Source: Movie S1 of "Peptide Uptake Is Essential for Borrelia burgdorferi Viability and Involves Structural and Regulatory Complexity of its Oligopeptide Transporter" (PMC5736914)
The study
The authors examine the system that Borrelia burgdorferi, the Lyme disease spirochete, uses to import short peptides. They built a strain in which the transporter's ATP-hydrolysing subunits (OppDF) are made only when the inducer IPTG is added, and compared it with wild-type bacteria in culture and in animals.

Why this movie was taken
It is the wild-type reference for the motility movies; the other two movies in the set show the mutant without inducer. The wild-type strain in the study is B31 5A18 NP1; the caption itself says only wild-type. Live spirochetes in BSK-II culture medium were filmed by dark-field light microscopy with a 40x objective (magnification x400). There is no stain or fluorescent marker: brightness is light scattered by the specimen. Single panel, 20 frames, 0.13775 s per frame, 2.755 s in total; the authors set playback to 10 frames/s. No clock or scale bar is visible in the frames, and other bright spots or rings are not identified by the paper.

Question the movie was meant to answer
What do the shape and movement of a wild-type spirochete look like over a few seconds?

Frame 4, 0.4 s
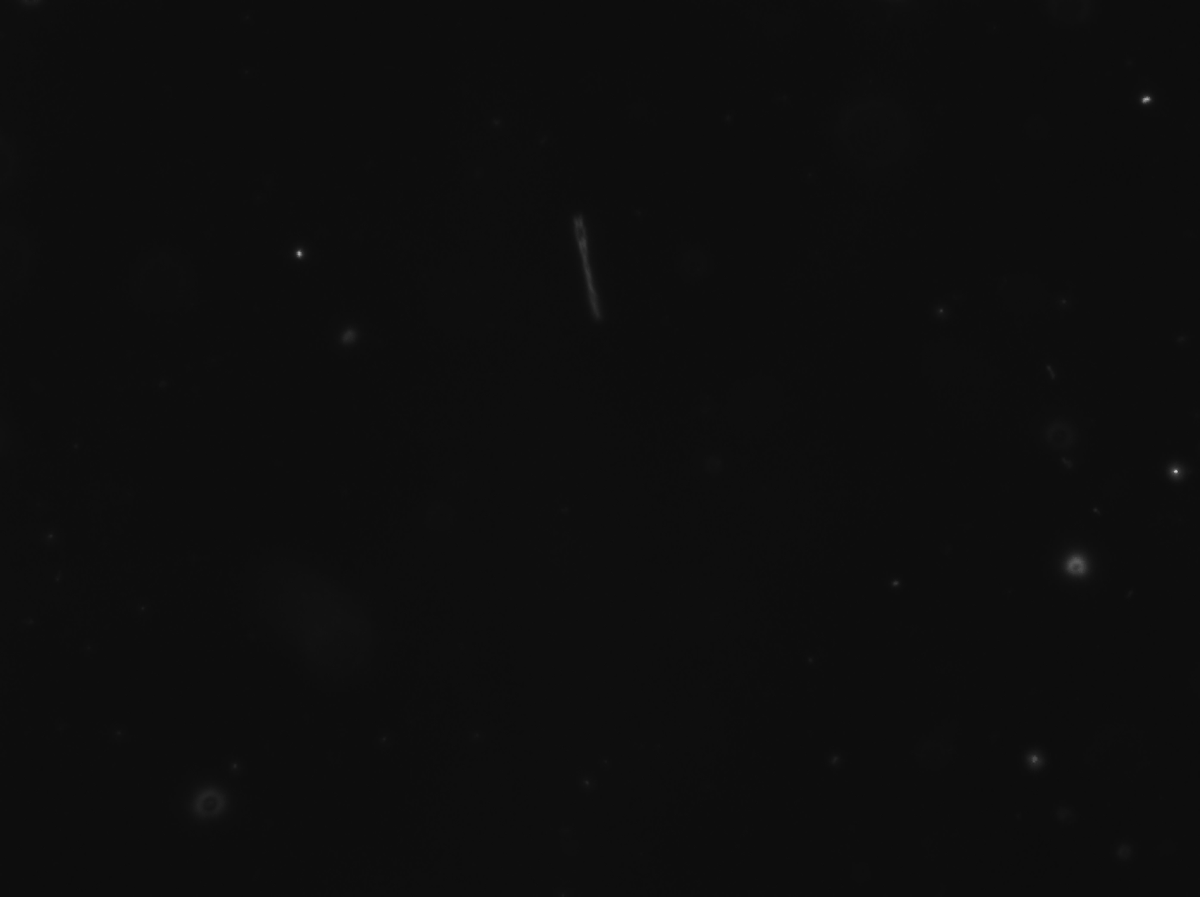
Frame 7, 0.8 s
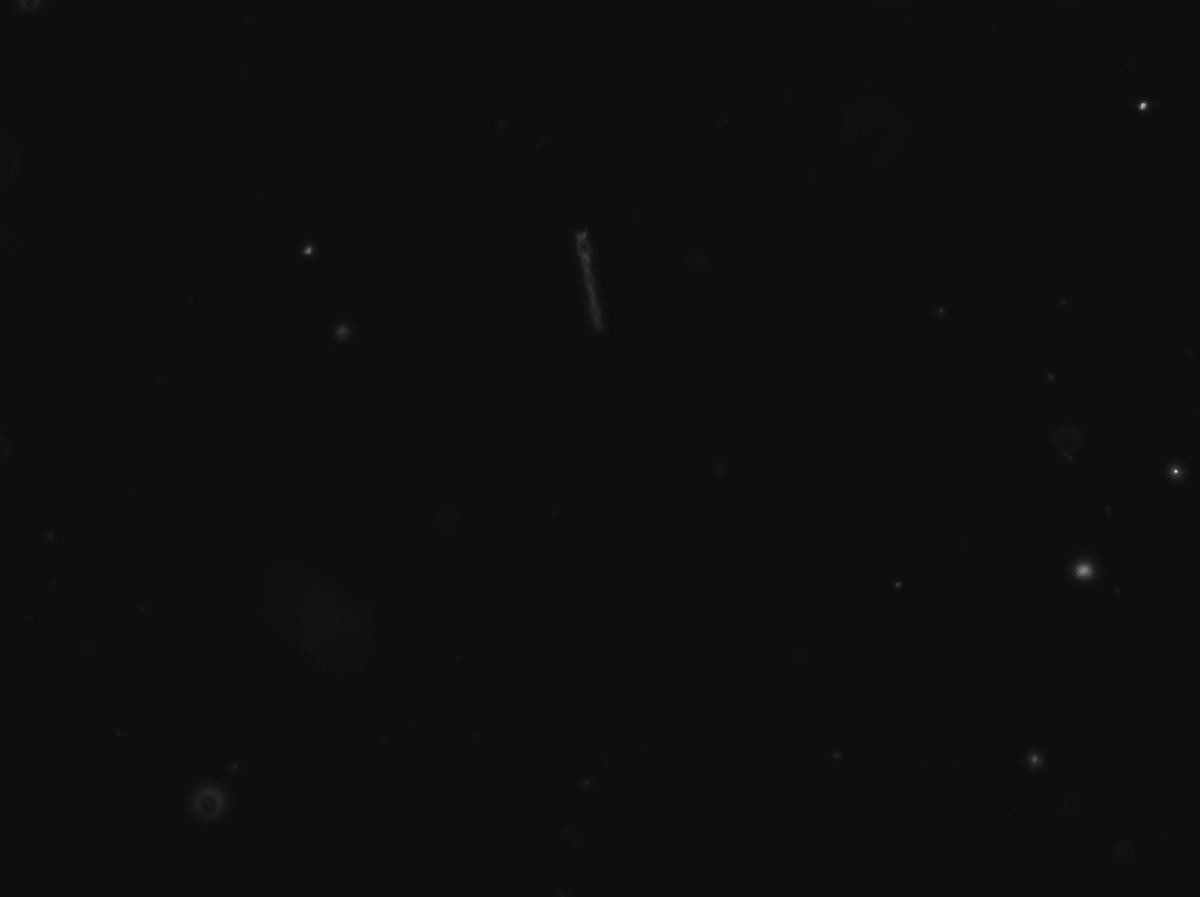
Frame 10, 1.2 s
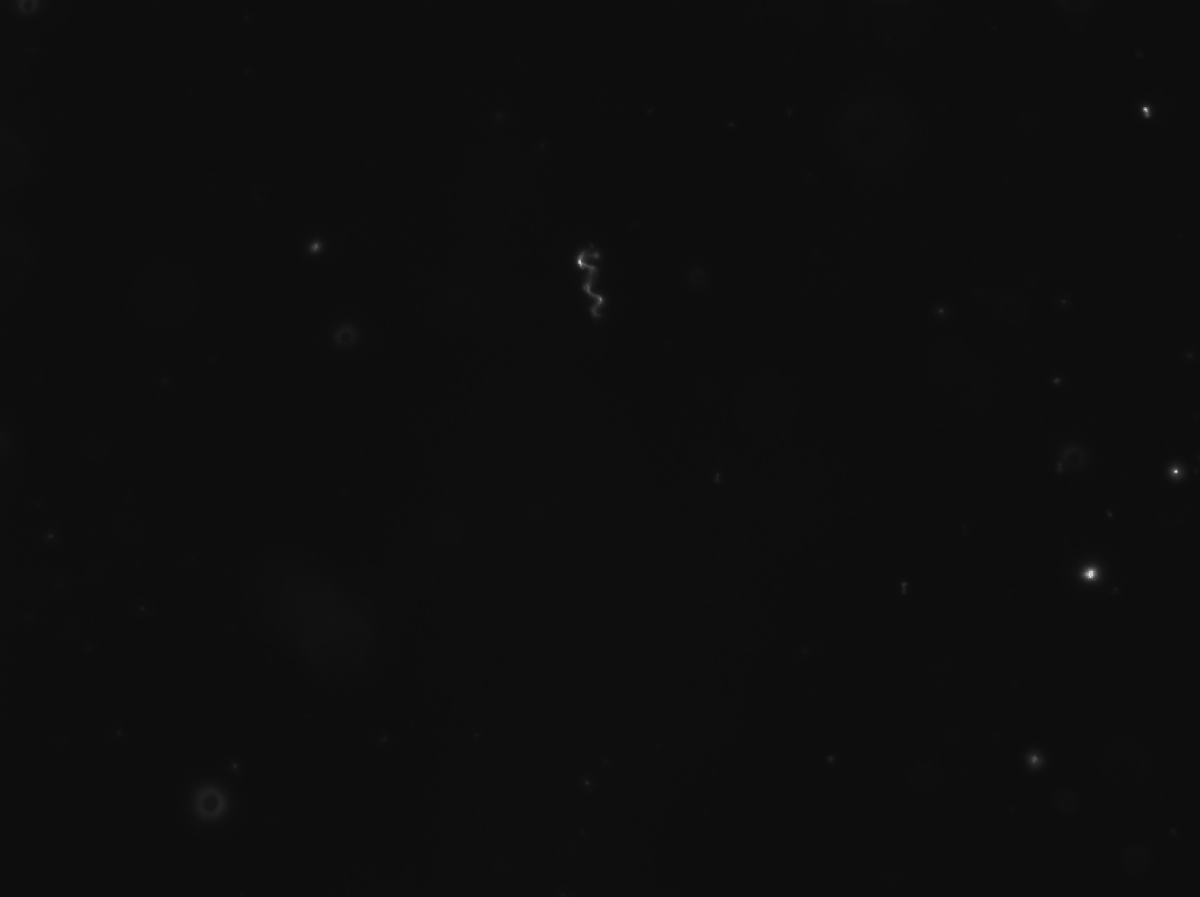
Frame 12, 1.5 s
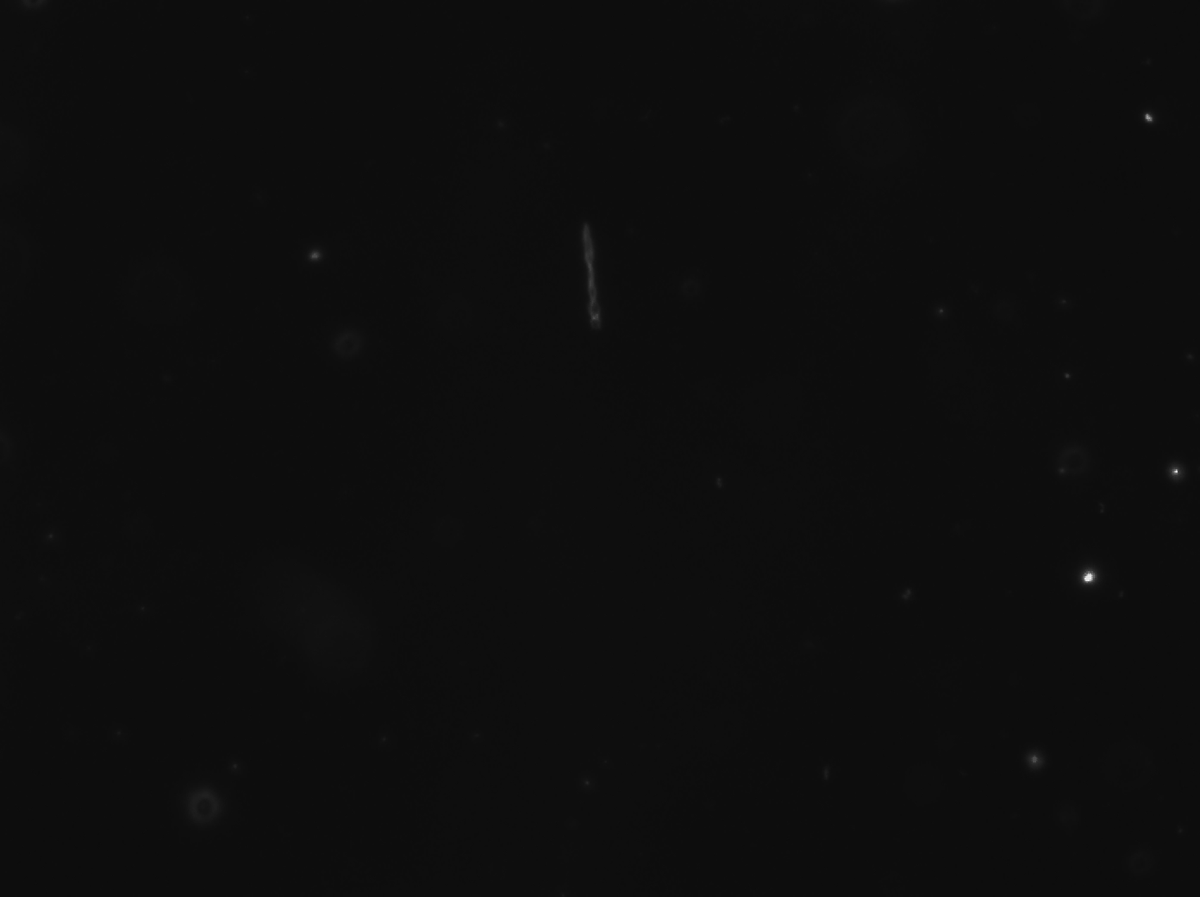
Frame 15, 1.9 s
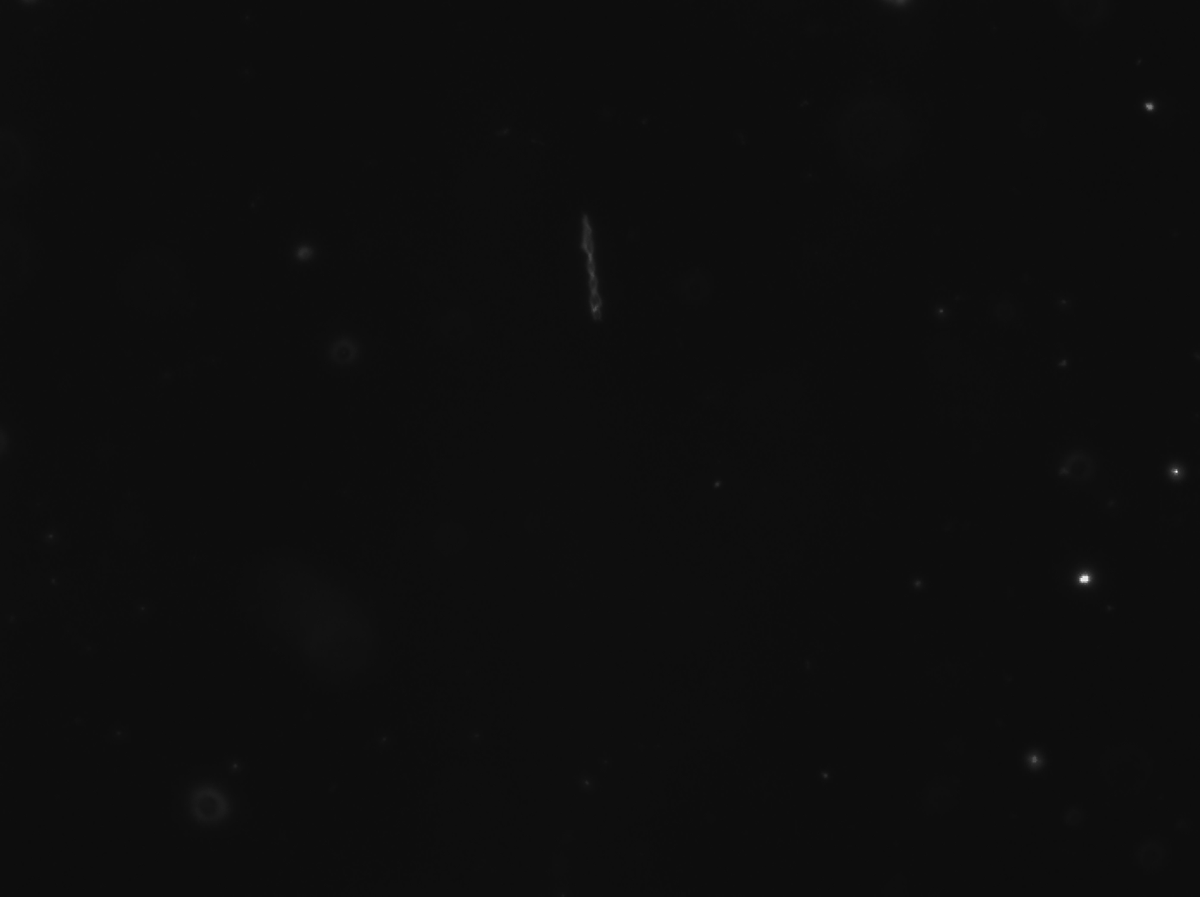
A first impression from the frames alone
The broad or hooked end is at the trailing pole in both swimming directions and changes poles across the flex. Frames show a hook or loop at the trailing pole at 0.3 s and 0.8 s, which is most compact and bright at 1.0-1.2 s. From 1.4 s that pole is slender and leads, while the formerly leading pole is broad and bright, and is resolved as a bend at 2.2 and 2.6 s. Inference: end shape follows the direction in which the local flagellar bundle is driven or loaded, not a fixed old-pole/new-pole difference. A similar link between end shape and swimming direction is known in Leptospira, but Borrelia flagella overlap at mid-cell and form a flat wave, so the same rule is not assured. The exchange is complete within about one frame interval of the flex ending, so end shape might serve as a readout of motor state at each pole.

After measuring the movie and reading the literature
Bent end swaps poles when Lyme spirochete reverses
In one filmed wild-type Lyme spirochete that reversed once, the bulkier, sometimes hooked end was at the rear both before and after, so the two physical ends exchanged shapes.

The limit first: this is one cell and one reversal. The tests that would make it a rule (more reversals, other cells, visible flagella, mutants that never reverse) cannot be run on these movies.

A Lyme spirochete carries a bundle of internal flagella at each end. To swim, the two bundles must turn in opposite senses; to reverse, both must switch (review). Does the outward shape of each end show this? Here one wild-type cell swims down, contracts and swims back up, so each end can be seen both leading and trailing.

The observation holds. The cell moves down in frames 1-6, stalls in frames 7-11, shortens from about 110 to 79 px by frame 10, then moves up. The stage is still, but fluid flow accounts for roughly half of the first run. Light from the last 18 px of the upper end was 1.23-1.63 times that of the lower end in 7 of 7 frames before the contraction, and 0.56-0.85 times in 10 of 10 frames after it. Images show why: a hook at the upper end in frames 2, 3 and 7, a loop in the flex, then a tapered upper end and a knotted or bent lower end.

The main rival was that the cell simply turned round. I tested this with the brightness pattern along the inner body. It matches the earlier pattern unflipped in 10 of 10 later frames (0.41-0.84, flipped at most 0.01). The physical ends kept their places and exchanged shapes.

Two details of the first reading need narrowing. The trailing end is not always hooked; in frames 1 and 4-6 it is only broader or brighter. And the exchange is staggered: the lower end gains light in frames 8-10, before the upper end loses its bend, so for a moment both ends are bent.

Evidence against: width is a weak score and fails in frame 17; the upper end becomes sharper after the flex, so focus or tilt changed; and a stuck mutant in Movie S2 has a hooked end without swimming. Neither mutant movie contains a run.

That the shape follows direction in this cell is seen. That it reports local motor state is untested; drag or a wave growing rearward would look the same.

The source paper's relevant text and Figs 5-6 do not address reversal or end shape. The nearest known rule is in Leptospira, spiral end first and hook end last, with pauses when both ends match. What is left as new is one Borrelia example. Classic motility papers could not be opened and may already contain it.

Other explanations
1. The cell turned end for end, so the hook stayed with one physical pole (about 2%). For: 0.14 s between frames 10 and 11 is unseen. Against: the inner profile matches unflipped in 10 of 10 later frames, with a working control; the lower pole bends before extension.
2. Focus or tilt artefact (about 7%). For: the upper pole is sharper after the flex (0.106-0.137 against 0.089-0.098 before), so focus or tilt did change; dark-field scatter depends on orientation, so light is not purely contour length. Against: unthresholded flux, which simple defocus roughly conserves, still reverses at both ends, and bends are visible at both poles at different times.
3. Coincidence of bending phase or of a single switch, unrelated to direction (about 11%). For: one event; S2's stationary mutant has a hooked free end. Against: the same sign in 7 of 7 and 10 of 10 frames.
4. Within the main explanation: passive drag or a travelling wave that grows toward the rear, versus local motor direction. Cannot tell.

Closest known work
Nearest opened: PMC7225975 (review). Leptospira swims with a spiral end in front and a hook end behind; symmetric forms pause swimming, and the direction on restart depends on which asymmetric form returns. Same: the rear end is bent, and the change passes through a pause with both ends bent. Different: another genus, short non-overlapping flagella, rigid helix. For Borrelia the passages read give wave propagation and opposite, coordinated rotation at the two poles, with no end-shape rule. Left as new: one Borrelia cell showing the exchange, with pole identity checked.
PMC10703414 (opened): B. burgdorferi runs, flexes and reverses; a cheA2 mutant runs constantly. Same behaviour; no end shape in passages read.
PMC2237901 (opened): flat backward waves and back-and-forth crossing of a platelet; no end shape in passages read.
PMC8609358 (opened) and PMC7065911 (opened): Borrelia flagellar collar and Leptospira flagellar sheath; no such rule in passages read.
PMC3771095, PMC43591 and PMC122921 (ids tried from memory for classic motility papers) could not be opened; those papers may already describe this.

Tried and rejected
Stage drift: fixed spots do not move. Flow: present, explains roughly half of the first run, not all. Threshold or window choice: 12 settings give the same sign of the mean. Repeated frames: differences nonzero and similar. Saturation: values near the cell stay at or below 212. Uneven lighting: background beside the path 13.0-14.0. End-for-end turn: rejected by the unflipped inner profile, 10 of 10 frames. Simple defocus: flux still reverses, though a tilt or focus change did occur. Width alone: too weak, frame 17 breaks it. 'Trailing end always hooked': rejected, frames 1 and 4-6 show no resolved hook. 'Exchange complete within one frame interval of the flex ending': narrowed, since the lower pole already changes in frames 8-10. Repeat in S2 and S3: no runs to score.

